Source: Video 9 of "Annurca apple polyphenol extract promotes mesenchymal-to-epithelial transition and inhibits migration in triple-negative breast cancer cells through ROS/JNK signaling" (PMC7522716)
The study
The authors test how a polyphenol extract from Annurca apples (APE) affects the migration of human triple-negative breast cancer cells in culture, and whether reactive oxygen species (ROS) and the kinase JNK are involved, using the ROS scavenger NAC and the JNK inhibitor SP600125.

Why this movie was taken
It is the untreated control for a set of scratch assays in MDA-MB-231 cells; the companion movies show cells given 200 µM (catechin equivalents) APE, alone or after NAC or SP600125. A confluent layer was scratched with a pipette tip to leave a cell-free strip, washed, and filmed. There is a single panel, in phase contrast with a 5x objective, with no fluorescent marker or stain; grey levels show cell outlines and texture only. The cells were kept at 37 °C in 5% CO2. Frames are 20 min apart; the printed clock runs from 00:00 to 28:00 h:m. Scale bar 200 µm.

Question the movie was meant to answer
Without any treatment, does the cell-free area change over time, how fast, and what do the cells at its edges and further away do?

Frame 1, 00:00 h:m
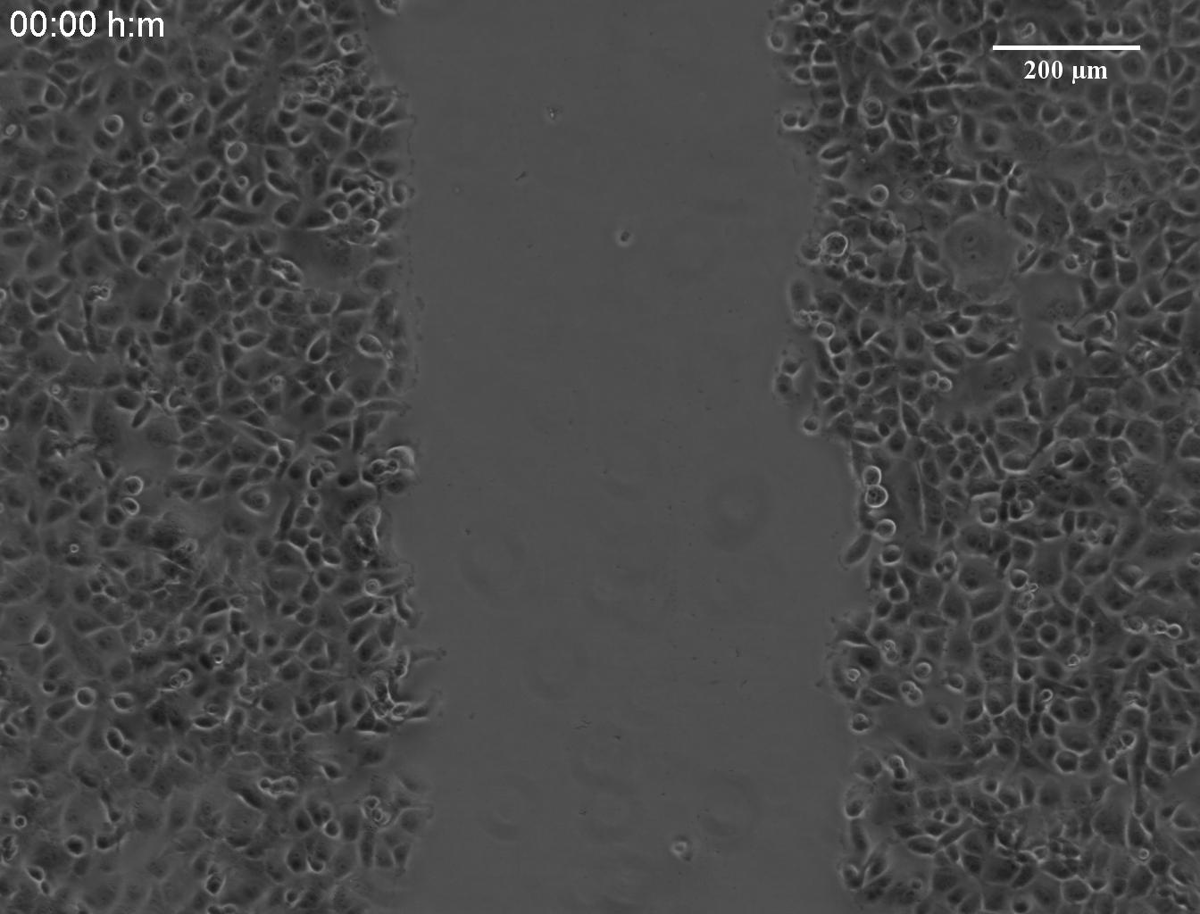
These MDA-MB-231 cells are mesenchymal-like, triple-negative breast cancer cells, known from other work to lack E-cadherin and hold on to neighbours only weakly. Scratching removes a strip of the layer, so cells at the margin lose contact on one side and gain bare substrate. Such cells normally respond by polarising: Rac- and Arp2/3-driven actin pushes out a lamellipodium, new integrin adhesions grip the substrate, and myosin pulls the rear forward. Because their junctions are weak, they tend to invade as loose individuals rather than as a coherent sheet. With no APE, NAC or SP600125 present, this movie sets the baseline migration against which ROS- and JNK-dependent effects will be judged; division could also help fill the gap over 28 h.

At time zero the response has barely begun. The gap is about 500–620 µm wide and empty apart from a few bits of debris or loose cells. Most marginal cells are compact, without broad protrusions, though a few on one side already extend short processes. Rounded, refractile cells along the cut are probably injured or loosened by the tip; those deeper in may be mitotic or dying. Behind the edges the cells are packed and polygonal, with a few very large, flat cells, probably polyploid, among them.

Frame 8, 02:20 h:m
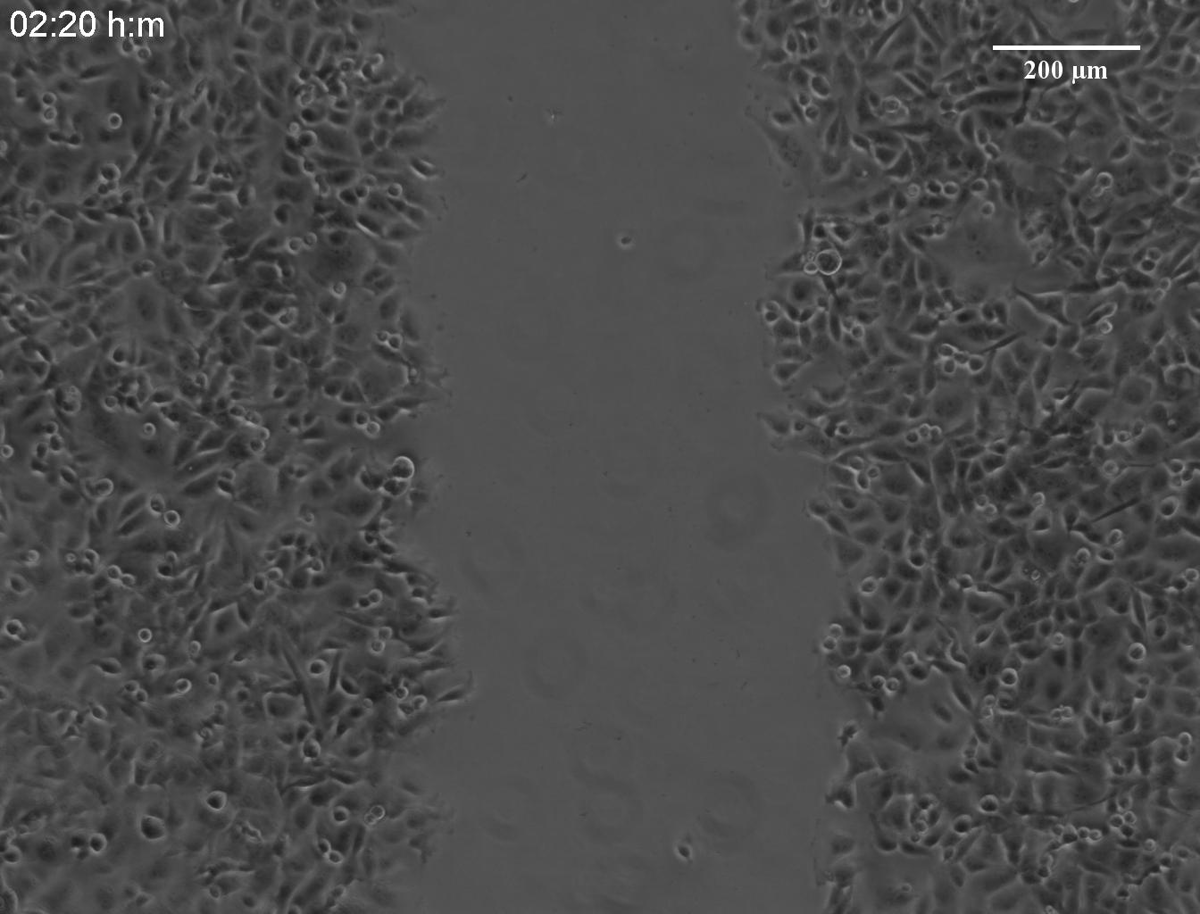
Marginal cells have begun to spread and crawl, and both edges are advancing into the free substrate. The gap has narrowed by roughly 40–70 µm, to about 440–530 µm, which is some 8–15 µm/h per side and about equal on the two fronts. It was already shrinking in the first hour, so there is no sign of the edges recoiling first. The advance is too fast to come mainly from division, so protrusion and traction probably dominate, presumably lamellipodial actin pushing against new adhesions. Cells at the front now extend pointed or fan-shaped processes into the gap, and one broad, flat cell has spread beyond its neighbours. The edge advances unevenly, becoming ragged, as expected if cells respond individually. None has clearly broken away yet, so the loose invasion suggested earlier is not seen so far.

Behind the front, many cells have become more elongated and less tightly polygonal, suggesting that motility extends well into the layer. Paired rounded cells there are probably recent divisions, though a focus shift between about 01:20 and 02:00 prevents tracing most of them.

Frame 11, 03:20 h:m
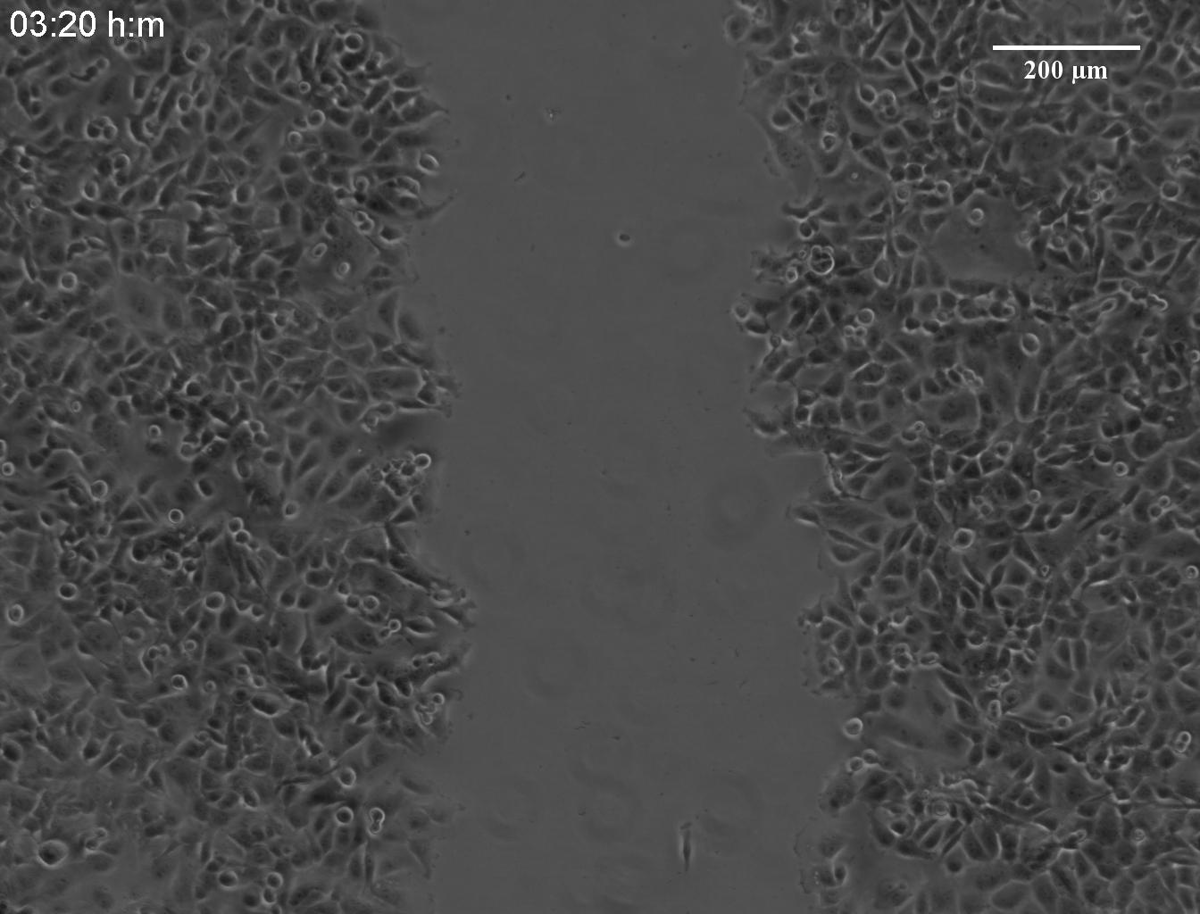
Both margins keep crawling inward. The gap is now roughly 410–510 µm wide, having lost about 10–40 µm in the hour, most around its middle. On average that is about 12 µm/h per side, the same pace as before, and the side with the broad flat cell moves faster for now (about 17 against 10 µm/h). Marginal cells there extend pointed processes and move forward while followers stay in contact behind them. The movement therefore looks like a loose, irregular stream, possibly with weak adhesion or crowding from behind holding the group together. No cell has clearly detached from either front.

One of the loose bodies inside the gap has stretched from compact to spindle-shaped, so it is a living cell that has gripped the bare substrate; the other stays compact.

Farther back, cells keep rearranging, and rounded singles and pairs appear, consistent with mitosis. Near both edges, large rounded cells become lobed clusters, which could be abnormal division or apoptotic blebbing; phase contrast alone cannot decide.

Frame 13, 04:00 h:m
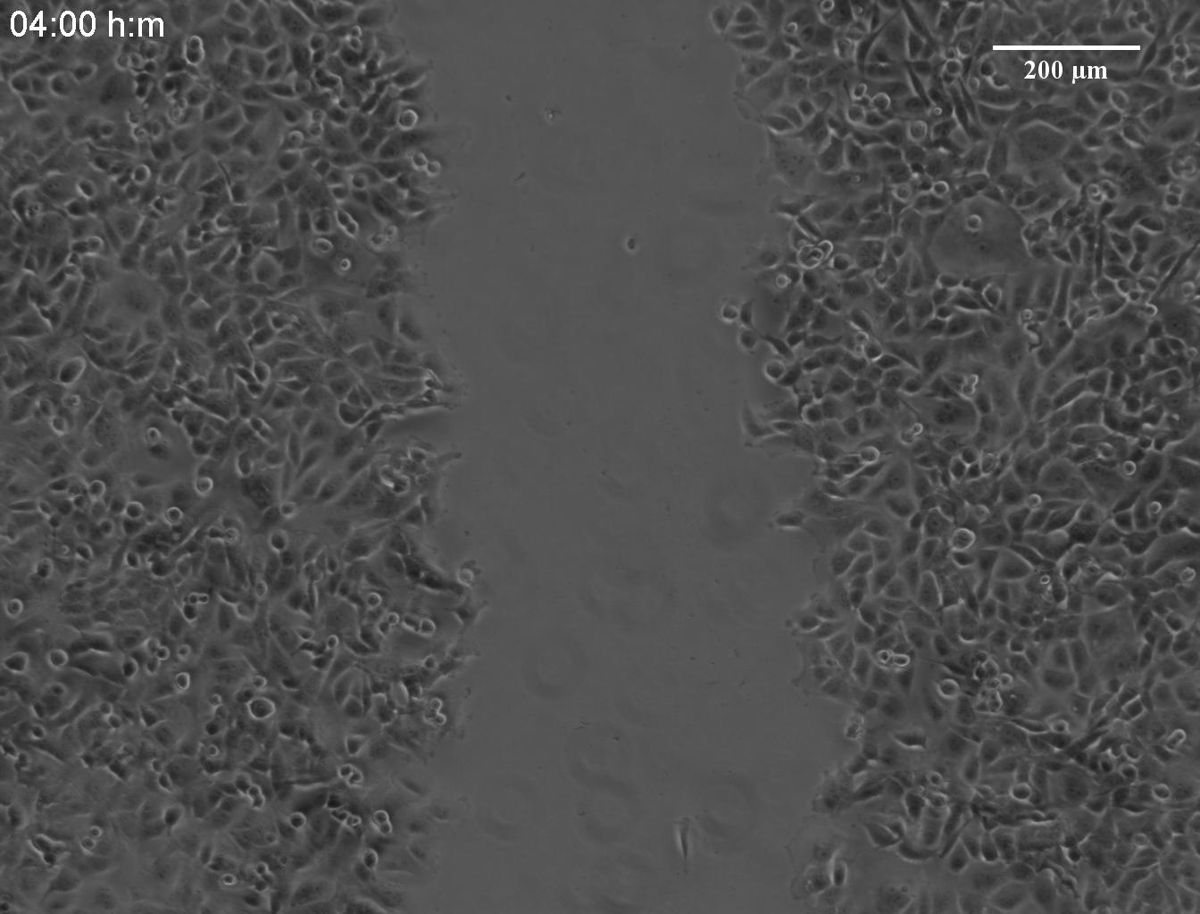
Marginal cells keep crawling in without yet breaking from the layer. The gap narrows by about 10–35 µm in 40 min, to roughly 405–500 µm, so the pace is sustained at about 12–13 µm/h per side and the two fronts are now nearly even. Small groups push forward 10–25 µm, and the furthest cells extend as narrow points with followers just behind. The broad flat leader is an exception, beginning to draw in its thin margin. Uneven advance fits cells protruding and gripping independently, with weak contacts or crowding keeping them together. The spindle-shaped cell alone in the gap leads with a small fan-shaped front and creeps about 10 µm along the wound rather than across it, so a cell without neighbours can crawl but here does not head for either margin.

One rounded cell at the opposite front becomes a pair by 04:00, most likely cytokinesis, so division can occur even at the migrating edge. The lobed body near the edge with the flat leader first becomes rounder, then splits into lobes again; abnormal cytokinesis and blebbing both remain possible. Farther back, neighbours reshape around the very large flat cell, whose outline becomes more domed, indicating continued motility inside the layer.

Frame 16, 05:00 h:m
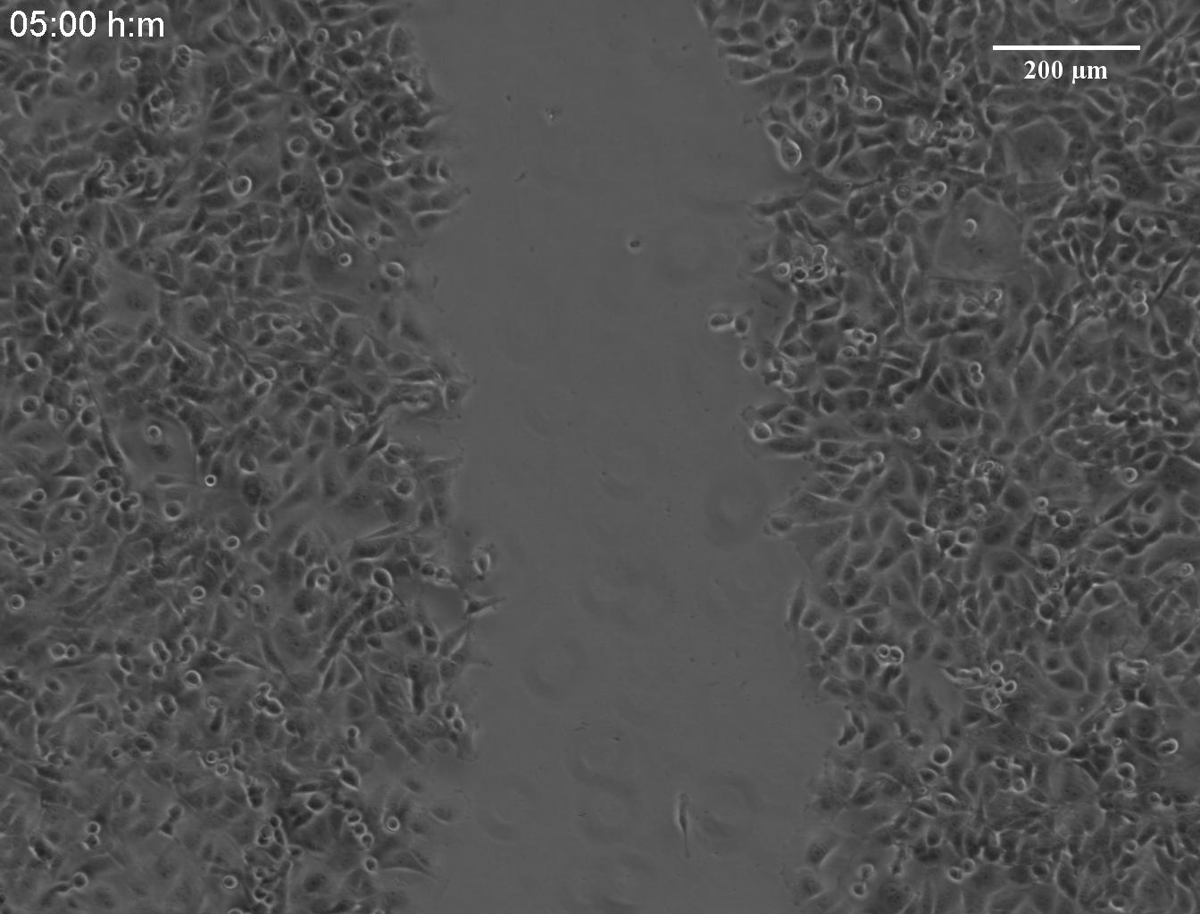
The front cells keep advancing by protrusion and traction at an unchanged pace. The gap loses about 10–30 µm in the hour over most of its length and about 50 µm at one place, leaving roughly 390–485 µm, which is still about 12 µm/h per side, with neither front consistently ahead. Some leaders barely move while the cells behind them lengthen toward the gap, and on the front opposite the former flat leader a thin, concave lamella spans neighbouring cells. This supports loose streaming with contacts that still transmit tension.

The broad flat leader pulls in its lamella by 04:20, leaving concave edges, and is a compact refractile oval from 04:40, probably entering mitosis or losing adhesion, so its protrusion stops locally. Behind that front, other rounded cells become pairs, likely cytokinesis. The lobed body near the edge now comprises several separate rounded units, making apoptotic fragmentation somewhat more plausible, though multipolar division remains possible. The isolated spindle cell keeps crawling behind its fan-shaped end, about 30 µm along the wound in the hour and so faster than either front, but parallel to the margins.

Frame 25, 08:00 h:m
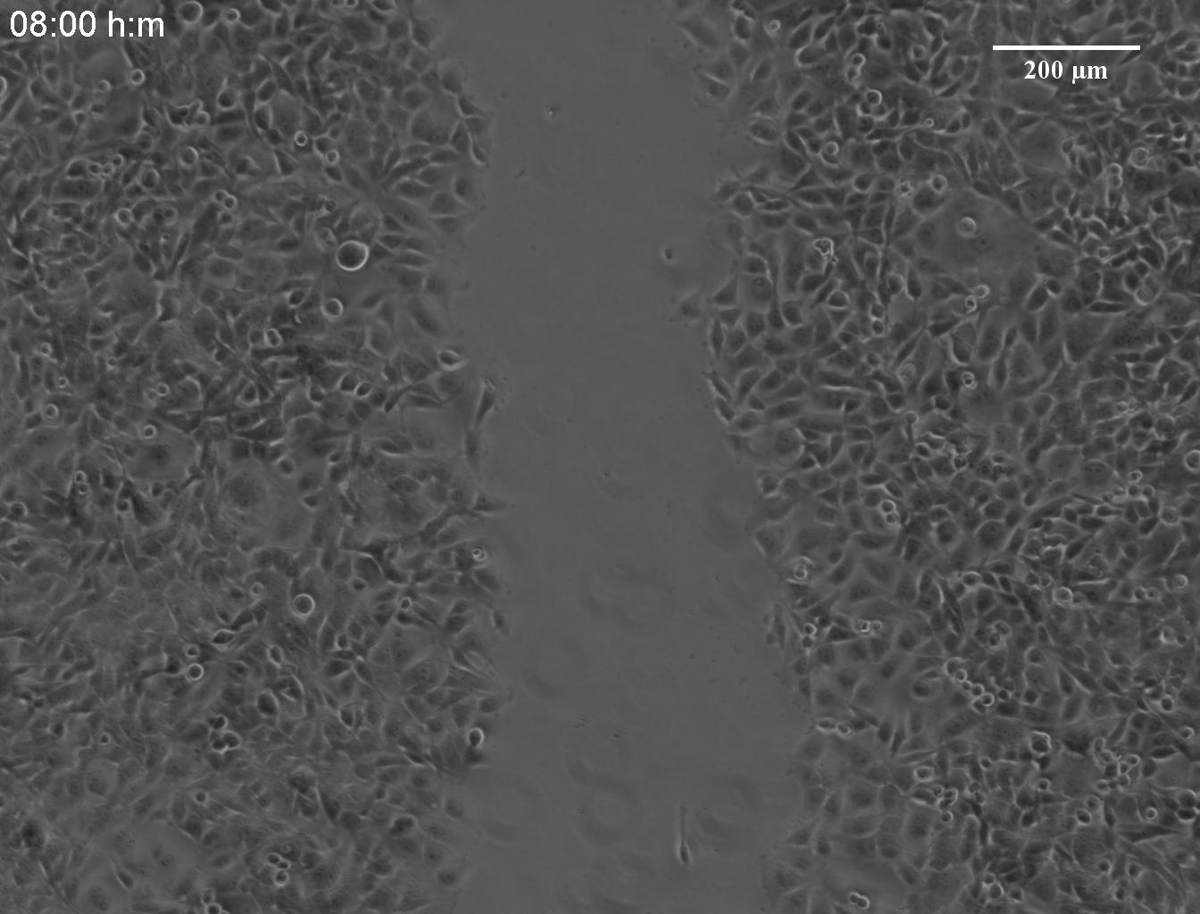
Both fronts keep migrating inward, and closure continues steadily: the gap loses about 60–90 µm over the three hours, leaving roughly 300–350 µm in its upper and middle parts and 380–400 µm lower down. Each front contributes about equally, some 13 µm/h. Locally the advance is patchy, perhaps reflecting differences in density or leader behaviour. Cells behind the advancing edge spread into broader, less packed shapes, suggesting that followers fill space while staying connected. No cell clearly leaves either front.

The former flat leader stays spherical until about 06:00, is paired with a second rounded cell at 06:20, and both flatten by 07:00, most likely mitosis lasting over an hour followed by respreading at the front. The lobed body nearby shrinks to an irregular remnant without respreading, favouring death over division. Behind the opposite front, a broad flat cell contracts abruptly to an angular, star-like shape by 07:00 and becomes a very large sphere by 07:20, possibly polyploid mitosis. The isolated spindle cell reverses: a fan forms at its other end by about 06:20–06:40 and it travels roughly 40 µm back along the wound, trailing a thin tail.

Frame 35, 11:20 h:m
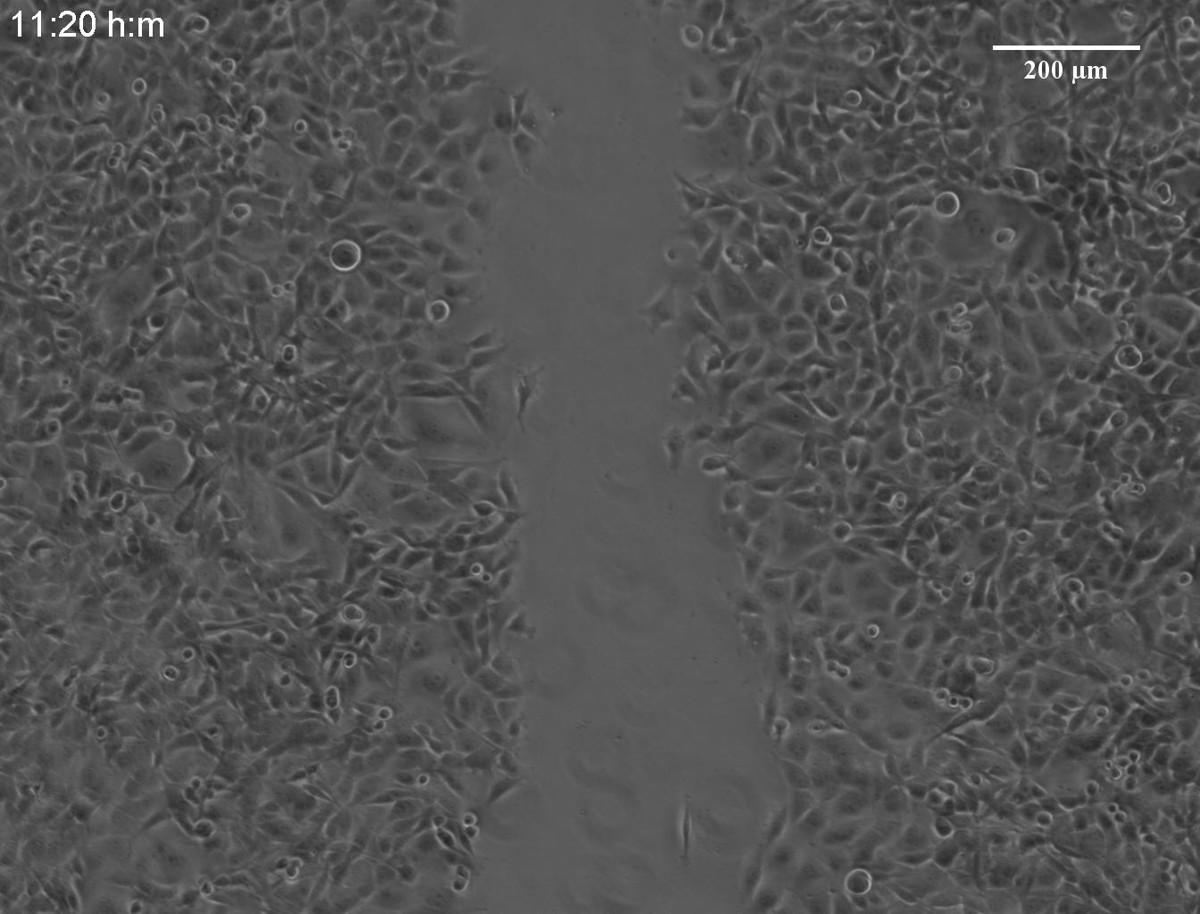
Both fronts are still migrating inward, and closure is steady. The gap loses roughly 70–90 µm in 3 h 20 min, leaving about 215–290 µm in its upper and middle parts and 310–325 µm lower down, still about 12 µm/h per side. The advance continues for hours, so it is more than a brief wound reaction; actin-driven crawling probably still dominates.

On the front opposite the former flat leader, a pointed leader now appears separated from the margin behind it, and a small cluster projects farther along that edge. This is the first good evidence of individual breakaway, though a thin lamella could still connect them. On the other front, a star-shaped leader extends several processes, and the margin reaches the compact loose body, which never spread. The isolated spindle cell turns round again, travelling about 50 µm along the wound behind a broad fan by 10:40 and then starting back. It is therefore motile but lacks a stable direction.

The giant sphere persists for about four hours without cleaving, making prolonged mitotic arrest or dying more likely than normal division. Another large cell rounds up beside the giant flat cell by 10:20, possibly entering mitosis, and a further large rounded cell appears deeper in that layer by 11:00.

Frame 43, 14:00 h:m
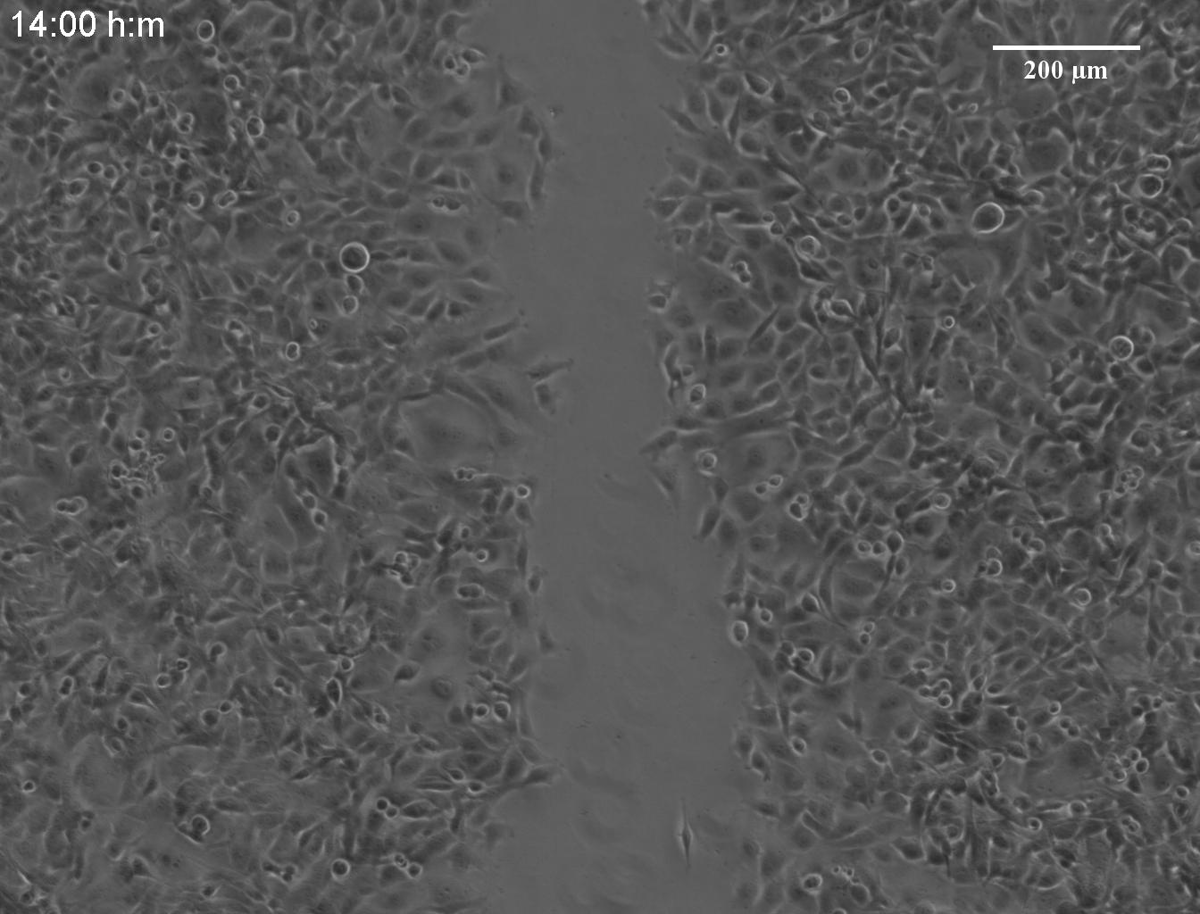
Both fronts keep migrating at a sustained pace: the gap loses about 40–70 µm in 2 h 40 min, leaving roughly 150–210 µm in its upper and middle parts and 260–280 µm lower down. The front with the projecting cluster contributes slightly more than the other in this interval.

The separated leader there rounds up by 11:40, is a pair by 12:00 and has given two respread, protruding cells by 14:00. This is most likely mitosis within the gap. The star-shaped leader opposite does the same a little later, rounding by 13:00 and becoming a pair at 13:40, with its local advance pausing meanwhile. Division thus adds migrating cells at both fronts, although crawling still accounts for most of the advance.

Deep in the layer, the large cell that rounded beside the giant flat cell probably divides around 11:40, leaving a cluster of smaller rounded bodies. The giant flat cell itself contracts by 13:00, and an ovoid body at 13:40 becomes a large sphere over its former area by 14:00, so it has probably rounded up. The earlier giant sphere, still uncleaved after more than six hours, looks increasingly arrested or dying. The isolated spindle cell stays elongated along the wound and shifts only 10–25 µm back and forth.

